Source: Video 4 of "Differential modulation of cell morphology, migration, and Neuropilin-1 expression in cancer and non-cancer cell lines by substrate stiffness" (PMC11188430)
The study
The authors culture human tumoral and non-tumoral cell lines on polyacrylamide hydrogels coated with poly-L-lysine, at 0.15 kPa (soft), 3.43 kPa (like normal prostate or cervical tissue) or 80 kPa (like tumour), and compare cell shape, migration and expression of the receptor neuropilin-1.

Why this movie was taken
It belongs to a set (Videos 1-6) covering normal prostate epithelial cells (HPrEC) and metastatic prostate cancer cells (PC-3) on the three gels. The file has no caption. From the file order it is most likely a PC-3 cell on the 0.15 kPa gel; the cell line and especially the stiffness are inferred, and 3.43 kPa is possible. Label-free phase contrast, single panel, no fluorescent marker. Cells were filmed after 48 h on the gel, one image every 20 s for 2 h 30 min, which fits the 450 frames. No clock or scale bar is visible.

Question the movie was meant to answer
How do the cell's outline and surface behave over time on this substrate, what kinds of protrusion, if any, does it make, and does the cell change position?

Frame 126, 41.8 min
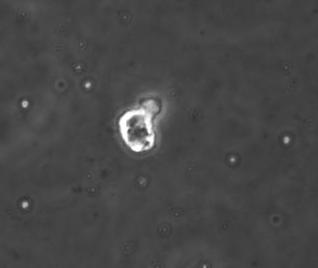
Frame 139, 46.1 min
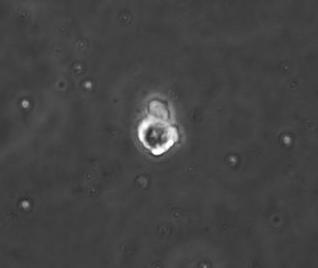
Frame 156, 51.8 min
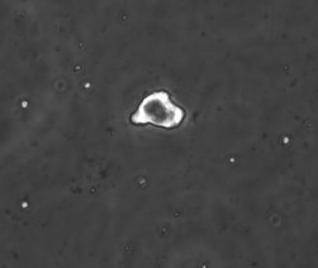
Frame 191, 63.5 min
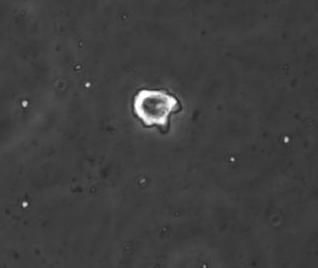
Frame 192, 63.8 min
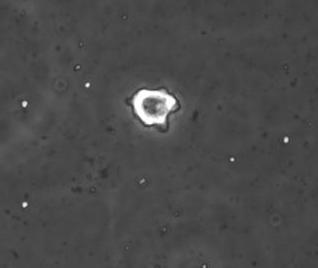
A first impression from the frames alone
The first haul: the body moves up to a stationary protrusion tip. Seen: while the lobe thins to a spike and then a nub, its tip hardly moves relative to particles. The body advances about a quarter of a diameter per minute and ends near the tip's site. Inference: actomyosin contraction against a load-bearing contact pulls in a cell that otherwise looks poorly attached. This would be notable on a very soft, poly-L-lysine-coated gel, but the stiffness is itself inferred.

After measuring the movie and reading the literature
Rounded cancer cell moves onto its protrusion's site
Once, in one prostate cancer cell on a very soft gel, the cell body slid away from a protrusion whose tip stayed almost in place, then came back about half a cell width in three minutes until its centre lay close to the tip's former position.

What cannot be decided comes first. Whether the tip is anchored, and whether contraction pulls the cell, needs gel beads, myosin inhibition and adhesion perturbation. None is possible here. My substitute, following gel marks, works far from the cell (0.03 px) but fails beside it. What follows is one event in one cell.

The cell is PC-3 on 0.15 kPa: the supplement says so, and Fig. 3A appears to show this same field.

For about 35 min the cell is a quiet sphere with small blebs. It then pushes a large pale lobe upward while the body slides the other way, centroid y 118 to 135 by frame 146. The lobe thins to a spike and a nub. Its tip edge stays within about 2 px at lower thresholds, 5 px at the strictest, while the body returns. The body moves 26.7 px in 3.3 min, the largest such step in the movie. Fixed particles do not follow.

Three corrections. The mean speed is 0.17 diameter per minute; a quarter is only a peak. The tip serves as a reference for about the first 10 px; afterwards the front advances another 18 px beyond its site. Much of the step is a return; the net gain is about 13 px, some 6-7 um.

A lobe held near its tip, with shortening and rear release, is my preferred inference (about 55%). The thinning spike favours it. The overshoot, the creeping strict edge and the vanishing trailing protrusion also suit flow into a stabilised lobe with rear release (about 30%). Little force is required: an otherwise free sphere this slow needs about 0.01-0.02 pN (my Stokes estimate), so one weak poly-lysine contact might do.

Repetition is poor. The two next largest shifts in this movie lack a stationary thin tip. On 3.43 kPa the one tracked cell put out a lobe and went back to where it was. On 80 kPa one elongated cell snaps onto its lamella, which the authors describe as retraction that impels the cell. No second soft-gel PC-3 movie exists, and eight sampled HPrEC frames cannot exclude short events.

The nearest paper is the source itself. Reviews I opened describe protrude-attach-pull, and bleb translocation anchored at the neck, with doubts about its efficiency in 2D. I found no account of this step on so soft a gel, but the search was thin. It is a known kind of movement in a slightly unexpected setting.

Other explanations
1. Body flow into a stabilised lobe plus rear release, with no load at the tip: about 30%. For: front overshoot, trailing protrusion disappears as the fast phase starts, area falls. Against: the lobe narrows to a spike instead of filling (frames 147-149).
2. Passive elastic recoil or pivoting about a tether: about 12%. For: the body had just been displaced about 17 px the other way. Against: it travels about 13 px beyond its starting place.
3. Flow, drift or focus: about 3%. Against: particles fixed and tip nearly stationary while the body moves. The loose-speck flow test was not completed (script error), so flow is not directly excluded.
4. A new front protrusion after frame 152 probably contributes to the second half under any of these; it cannot be separated in phase contrast.

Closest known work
Nearest: PMC11188430 (source; passages, Figs 3-5, supplement opened): sudden retraction that moves a PC-3 cell forward, at 80 kPa from an elongated cell. Left as new: one rounded, blebbing cell on 0.15 kPa doing a similar-looking step.
PMC3989058 (opened in passages): bleb moves cytoplasm and centre of mass forward with anchorage at the bleb NECK; possible in 2D if adhesion suffices, yet several bleb-using cells migrate efficiently only in 3D. Here the tip seems fixed, on an unconfined soft gel.
PMC9337749 (opened in passages): adherent cells attach the protrusion and pull; blebbing Walker cells reported unable to migrate on 2D substrates.
PMC6689027 (opened in passages): filopodia attached to fibronectin beads bear myosin IIA-dependent pulling; no cell-body haul in the passages read.
PMC12994749 (not opened, abstract only): model in which bleb motility gains from adhesion forces.
PMC4195729 (not opened, abstract only): adhesion-independent migration in alginate.

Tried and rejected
Dark-outline tip trackers failed in many frames and caught debris; replaced by a three-threshold drift-corrected edge, whose lowest threshold includes halo and gives stray x values (frame 145: 165; frame 146: 149). Gel marks as label-free traction: distant particles track to about 0.03 px, so the method works, but marks beside the cell have poor correlation and 1-2 px jumps at control times, or no fit at all. Contrast-stretched search for gel wrinkles: none recognisable. Loose-speck flow test: not completed. Frames 401-421 were excluded from the step ranking because of dim illumination. The later large shifts were viewed and show several protrusions but no stationary thin tip.

